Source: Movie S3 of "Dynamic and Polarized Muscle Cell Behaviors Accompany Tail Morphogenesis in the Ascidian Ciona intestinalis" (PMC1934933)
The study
The authors introduce plasmids into one-cell Ciona embryos by electroporation, so that muscle cells make fluorescent proteins in chosen parts of the cell. They film living embryos by confocal microscopy while the tail forms, and compare wild type embryos with embryos in which muscle development is disturbed.

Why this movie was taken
It is the wild type recording for tracking muscle nuclei during the tailbud stages. The embryo carries sna>H2B-RFP, a histone fusion driven by the snail promoter that marks chromatin (red). Selected tracked muscle nuclei are false-coloured (blue, light blue, green, yellow); these colours are labels, not extra reporters. The grey image shows the embryo outline, with trunk and tail. Single panel. The printed clock (h:min:s) runs from 00:00:00 to about 01:04:29, roughly 2.4 min per frame if evenly spaced. No scale bar is visible.

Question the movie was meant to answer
How do individual muscle nuclei at different positions along the tail move over time, relative to the embryo and to each other?

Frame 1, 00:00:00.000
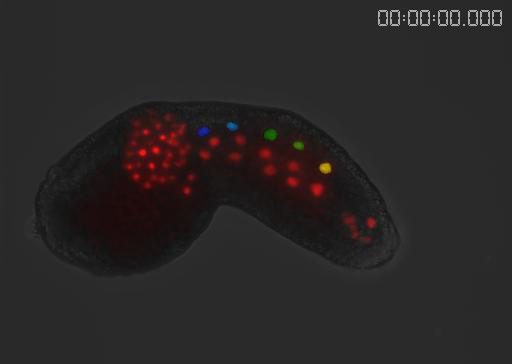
The tail of this ascidian embryo is a simple axial organ. Known anatomy places a central notochord under a dorsal nerve cord and above an endodermal strand, with a band of muscle on each flank and epidermis outside. Each *Ciona* muscle band normally has about 18 large, mononucleate cells that stop dividing early and do not fuse. They couple end to end and later bend the larval tail, so a nucleus can stand for one persistent cell.

The embryo is now a tailbud, with its tail already distinct from the trunk and curved ventrally. H2B-RFP reports chromatin where the snail promoter has been active. Large, well-spaced nuclei form roughly three rows along the flank, as expected for the muscle band. The five tracked nuclei belong to its dorsal row, from the tail base to well along the tail. The small, crowded nuclei in the trunk are probably mesenchyme, another snail-expressing lineage; the few clustered near the tail tip may be the posteriormost muscle cells.

The muscle cells are therefore already ordered, but the tail probably has much lengthening ahead. Tracking tests whether nuclei simply ride along with the growing tail, spreading apart, or also shift relative to their neighbours, as they would if cells rearranged or nuclei moved within them.

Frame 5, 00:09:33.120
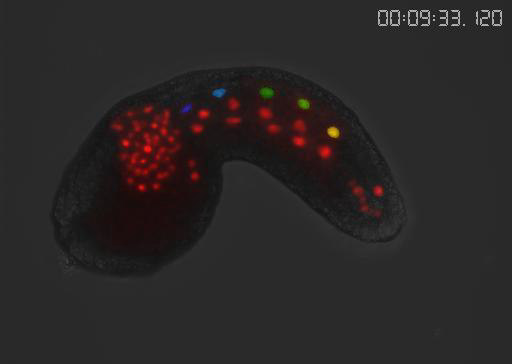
The tail is lengthening and bending ventrally at once, and the muscle nuclei spread with it. The dorsal row gained roughly a fifth in length in under ten minutes, fairly steadily, and every gap between its five tracked nuclei widened. The middle and ventral rows spread progressively less, as expected when the dorsal flank lies on the outside of a tightening curve. Trunk and tail now close a deeper ventral notch. The yellow-labelled nucleus barely moved away from the bright nucleus near the tip, so extension is concentrated in the anterior and middle tail.

The tracked nuclei keep their order, and the rows hold their spacing across the band, which argues for stretching of existing cells rather than neighbour exchange. Several nuclei, including the light blue one, also look longer along the axis, consistent with stretch, though tilt could contribute. Probably the elongating notochord supplies much of the push; in other *Ciona* work, ventral notochord contractility helps bend the tail.

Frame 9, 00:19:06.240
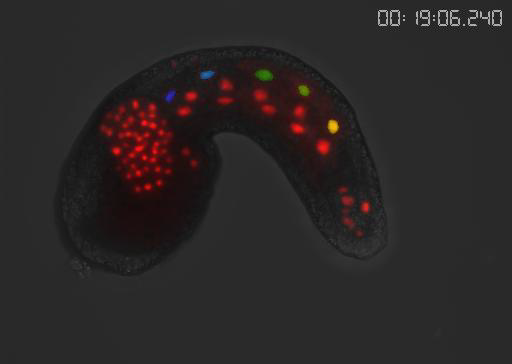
The tail keeps elongating through its muscle band, and extension now reaches the posterior part too. The gap between the yellow-labelled nucleus and the bright nucleus near the tip has widened by nearly a fifth, so the earlier anterior and middle bias was temporary. The tracked dorsal row lengthened about 15%, in steady increments slightly smaller toward the end. The middle and ventral rows gained almost as much, so axial stretch is now nearly uniform across the band, although the tail still curls ventrally.

The tail also narrows modestly as it lengthens, as expected if tissue volume is redistributed along the axis rather than added by growth. The tracked nuclei neither divide nor change order. All of them except the green one slip slightly forward of their middle-row neighbours, hinting at mild shear between rows along much of the band, not only at the tail base. Because nuclei alone do not show cell borders, cell elongation remains the likeliest cause, but nuclear movement within cells could contribute.

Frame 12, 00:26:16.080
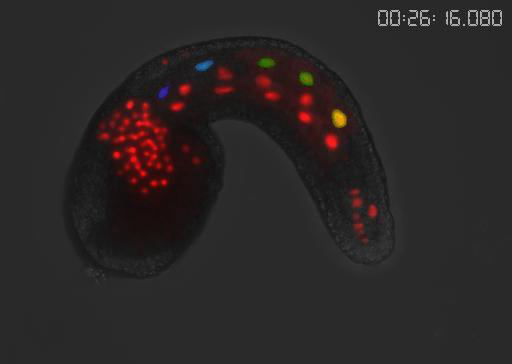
The muscle band continues to stretch along the tail while ventral curling goes on, adding roughly 7 degrees between the tail base and the yellow-labelled nucleus. The tracked dorsal row lengthens by about 9% in seven minutes, in even steps and somewhat more slowly than before. Over the same stretch of tail, the middle and ventral rows gain more (about 12-13%), reversing the earlier dorsal lead. A tightening curve alone should favour the outer, dorsal flank, so the reversal points instead to slip between rows: the yellow-labelled nucleus, and to a lesser degree the light green one, lag behind their middle-row partners. The green-to-light-green gap barely changes while its neighbours widen.

The gap toward the tip also widens, by about 13%, and the small nuclei there draw into a straighter file, probably as the narrowing tail aligns them, though a focus shift could contribute. The trunk mesenchyme cluster hardly expands, so the spreading is specific to the tail. Order is preserved without divisions, still favouring cell elongation over neighbour exchange. The yellow label's apparent enlargement probably reflects its drawn outline, not nuclear swelling.

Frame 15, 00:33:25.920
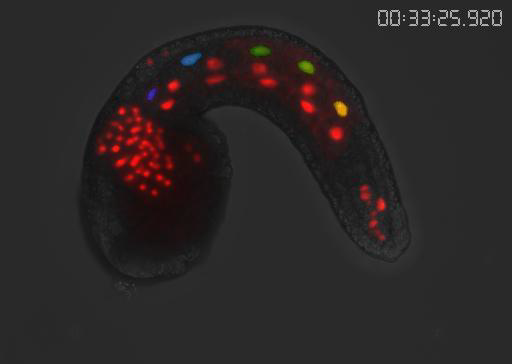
The muscle band keeps stretching along the tail, and ventral bending continues at about the same pace. The tracked dorsal row gains about 10% in seven minutes, in fairly even steps, and the middle and ventral rows gain about 11-12%. The bend between the tail base and the yellow-labelled nucleus tightens by roughly 8 degrees, mostly near the base. Stretch is strongest in the anterior and middle tail (tracked gaps up 9-13%) and weaker on either side of the yellow-labelled nucleus (about 6%).

The green-to-light-green gap, which had stalled, now widens at least as much as its neighbours. Local elongation may therefore come in pulses, although single-gap differences of a few percent are near the limit of what the drawn labels can show. Nuclei neither divide nor change order, which again favours lengthening cells, probably stretched with the extending notochord.

The yellow label shrinks back early, confirming an outline artefact. The small tip nuclei now form a zigzag, so their earlier straighter file was probably transient or a focus effect, not lasting alignment.

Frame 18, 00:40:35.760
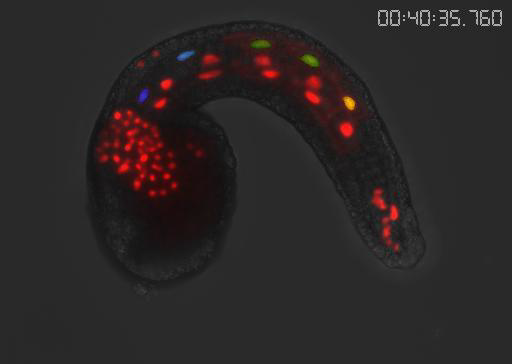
The muscle band keeps stretching, but the leading zone has shifted to the posterior tail. The gap from the yellow-labelled nucleus to the tip nuclei, weakest over the last interval, widens steadily by about 14%, while the tracked dorsal row gains about 9%. Middle and ventral rows gain similarly (8-10%), with the largest widening beside the light blue-to-green stretch and only a few percent beside green-to-light green. This supports elongation that is locally uneven and shifts along the axis, perhaps because different notochord regions extend at different times.

Ventral bending reaches a plateau: the tail curls about 3 degrees tighter early and then gives that back, ending with the bend it had at the start of the interval. The bend gained before is therefore kept while elongation goes on. The rows draw slightly closer around the light green nucleus, consistent with the band narrowing as it lengthens. Muscle nuclei keep their order and do not divide. The trunk mesenchyme nuclei change arrangement without the cluster lengthening, probably through local cell movement, though a focus shift could contribute.

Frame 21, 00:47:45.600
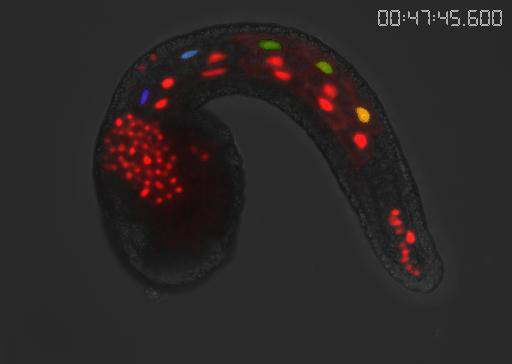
The muscle band keeps stretching, and the leading zone now spans the mid-tail and the tip. The tracked dorsal row gains about 7% in seven minutes, less than before, and the middle and ventral rows about 8-9%. The green-to-light-green gap, previously among the slowest, widens most (about 12%), mainly early. The light-green-to-yellow gap gains only about 5%, late, and its middle-row counterpart barely changes. This again looks like pulsed, local elongation rather than uniform growth. Alongside the light blue-to-green gap, the inner rows outpace the dorsal row, leaving the green nucleus slightly behind its neighbours, another small sign of shear.

The yellow-to-tip gap gains about 10%, and the tip nuclei themselves spread into a longer file, so axial extension probably reaches the posteriormost cells. Net curling hardly changes, although the mid-tail bends by a few degrees. Without divisions or changes of order, lengthening cells still explain the spreading best, probably carried by the notochord.

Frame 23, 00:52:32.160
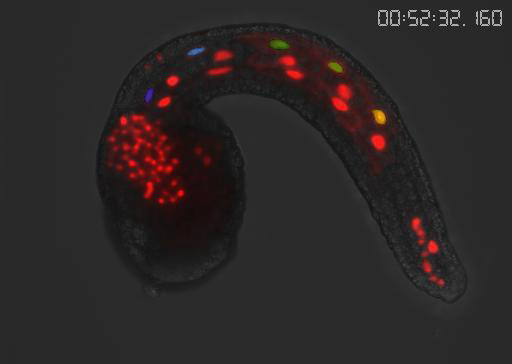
The muscle band keeps elongating, a little more slowly than before: the tracked dorsal row gains about 4% in under five minutes, and the middle and ventral rows about 5-6%. In the dorsal row, the leading zone moves back toward the posterior half. The light-green-to-yellow gap, slow last time, widens by roughly 8%. The gap from yellow to the bright tip nucleus gains about 7%, but the tip file itself does not lengthen, so its earlier spreading was not sustained.

Shear between rows accumulates in the mid-tail. Alongside the light blue-to-green stretch, the inner rows gain about 10% and the dorsal row only about 3%, so the green nucleus falls further behind its middle-row partner; the light green one lags by a similar extra amount. Unequal cell elongation could do this, as could nuclear drift within cells.

Ventral curling stops and begins to reverse: the tail opens by two or three degrees. Elongation and bending therefore remain partly separable. Nuclear order holds without divisions.

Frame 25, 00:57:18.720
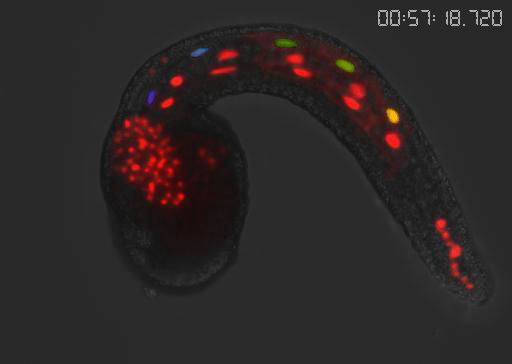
The muscle band keeps elongating at about the same pace. The tracked dorsal and middle rows each gain about 4%, and the ventral row about 5%. The base gap between the blue and light blue nuclei and its counterparts in the other rows change little (1-3%), so stretch again lies farther back: green-to-light-green gains about 5% in the dorsal row and more in the inner rows, and yellow to the bright tip nucleus about 6%.

The slippage between rows has moved. The green nucleus stops losing ground to its middle-row partner, while the light green one falls slightly further behind. Such shifting, local slip probably reflects cells elongating unevenly at different times, though nuclear drift within cells remains possible.

The tail also uncurls by about another one or two degrees, mostly late, so lengthening continues without further ventral bending. The tip nuclei form a longer, straighter file again; because this alignment has come and gone before, tail rotation or focus may contribute. Nuclear order holds, without divisions.

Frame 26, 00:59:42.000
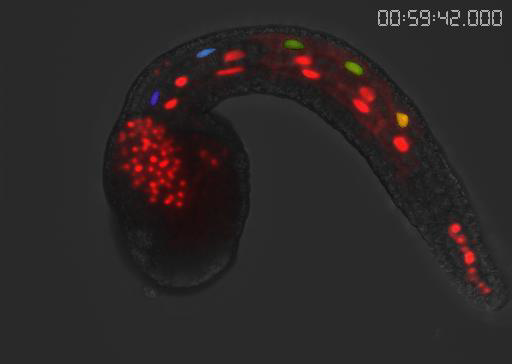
The muscle band takes another small step in elongation, and over one short interval the stretch looks nearly uniform. The tracked dorsal row gains about 2.5%, the middle and ventral rows about 2-3%, and the yellow-to-bright-tip gap about 2%, at least the recent pace. Differences between single gaps are too close to measurement error to name a leading zone.

Displacement is graded along the axis. The blue nucleus at the tail base moves little beyond the slight drift of the trunk, each more posterior tracked nucleus moves farther, and the tip nuclei move farthest. This fits many lengthening segments adding up, probably with the notochord extending beneath them, rather than posterior nuclei migrating individually.

The tail uncurls by another degree or two, mainly toward its end, adding to the tip's outward swing. Row order holds without divisions. The yellow label's pointed shape may partly reflect its drawn outline, so nuclear deformation cannot be inferred.

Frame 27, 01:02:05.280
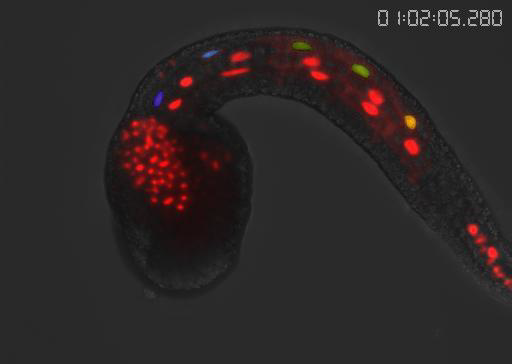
The tail mainly unbends over this interval, and elongation of the muscle band is modest. Behind the yellow-labelled nucleus, the posterior tail swings outward by roughly 5-6 degrees, carrying the file of tip nuclei and taking the extreme tip out of view. The tail in front turns by only about a degree or two, so uncurling is now concentrated posteriorly. This is probably the growing tail relaxing or straightening, though a passive shift of the free tip is possible.

The tracked dorsal row gains only about 1%, and the middle and ventral rows about 2%. Such small differences are tentative, but an opening curve would favour the inner flank. In the middle row all four gaps widen by a similar 1-2%, and the larger swings of single dorsal gaps are within the error of the drawn labels, so no part of the band clearly leads. The tip's large displacement therefore mostly reflects rotation, not local stretch. Row order holds without divisions.

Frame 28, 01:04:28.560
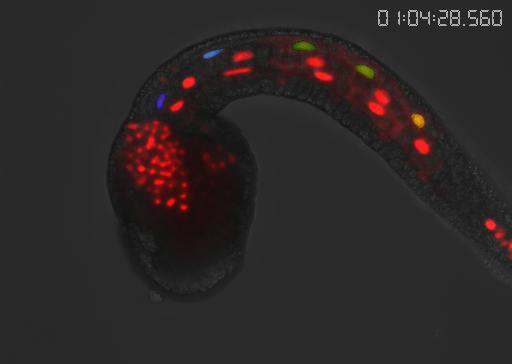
The tail keeps unbending while its muscle band lengthens only slightly. The opening has spread forward: the light-green-to-yellow segment, almost unturned last interval, now swings outward by about 3 degrees and the yellow-to-tip segment by 5-6, while the tail between light blue and light green holds its direction. The yellow-labelled nucleus and its middle-row partner are carried together, so tissue rotation explains most of their movement, and more tip nuclei leave view. Relaxation of the ventral curve or straightening by the notochord is probable, but passive swinging remains possible.

The dorsal row gains about 1.5%, the middle and ventral rows about 2.5% and the yellow-to-tip gap about 2%, too similar to name a leading zone. The blue nucleus simply drifts with the trunk.

Across the recording, the tracked nuclei spread widely without dividing or changing order. They therefore mostly ride with lengthening, reorienting tissue, with modest slips between rows. In a companion recording of this same embryo with marked membranes, the mid-tail muscle cells roughly double in length, I see no exchange of neighbours, and the nuclei stay near the middle of their cells. Uneven cell stretch is therefore the likelier source of the slips, although small nuclear drift is not excluded.

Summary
In the *Ciona* tail, a few large muscle cells per flank lengthen instead of multiplying. At 0 min their H2B-RFP-marked nuclei already lie in about three ordered rows. Over 64 min all three rows stretch about 2.2- to 2.3-fold, while the mid-tail narrows by about a third. I saw no muscle nucleus divide or change order. A companion recording of this same embryo (Movie S6) shows the membranes: mid-tail muscle cells roughly double in length, with no neighbour exchange that I could see. The extending notochord probably supplies much of the force; it is not labelled here, but its non-dividing cells lengthen about 2.5-fold in other *Ciona* work (PMC3913557). Fractional elongation slows from about 1.6% per minute in the first 26 min to about 0.7% after 57 min, while absolute extension falls by about a quarter.

Bending follows a different course. The tail curls ventrally by nearly 50 degrees in the first 33 min, stays nearly steady until about 48 min, then opens, mostly posteriorly and after 59 min, even as elongation continues. Meanwhile the trunk nuclei, probably mesenchyme, rearrange without comparable spreading.

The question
Largely answered. Relative to the embryo, displacement is graded late in the movie: basal nuclei move roughly with the trunk, while posterior ones travel farther as extension and rotation add up. Relative to each other, neighbours separate without changing order. From 0 to 64 min the four tracked gaps grow by about 2.3, 2.3, 2.1 and 2.1 times, base to tip, so stretch is widespread. The frames at 0, 26, 48 and 64 min show this best. The dorsal row also slips forward of the middle row, most clearly at the light green nucleus, by about 40% of the final spacing between cells. In the companion recording the mid-tail nuclei stay near the middle of their cells, so uneven cell stretch explains this better than nuclear drift; small drift remains possible.

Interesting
1. A ventral-row nucleus in the anterior tail becomes a thin rod, from nearly round at 0 min to over three times longer than wide by 48 min and over four times by 62 min, while other muscle nuclei stay near two or below. This could reflect local tension, confinement or nuclear softness. The shape change is clear, its cause uncertain. Test: image cell membranes and the lamina in 3D, then relax the tissue by laser cutting or myosin inhibition.

2. Local stretch seems to shift along the tail between intervals, yet net stretch is similar everywhere. In the middle and ventral rows these local differences rise and fall together, but the dorsal row does not share them, and its variation is close to label error. Confidence is moderate for the inner rows and low for the dorsal row. Test: track muscle and notochord borders together in 3D across several embryos.

3. Diffuse signal surrounds the mid-tail and posterior muscle nuclei from the start, but not those at the tail base. It coincides with the patch of cells carrying the membrane marker GPI-GFP in the companion recording, and its brightness rises only modestly. It is therefore probably crosstalk from that marker, or unincorporated histone in cells that received more plasmid, rather than blur from the opposite flank. The match is clear, the source uncertain. Test: image embryos carrying H2B-RFP alone and GPI-GFP alone with the same settings.

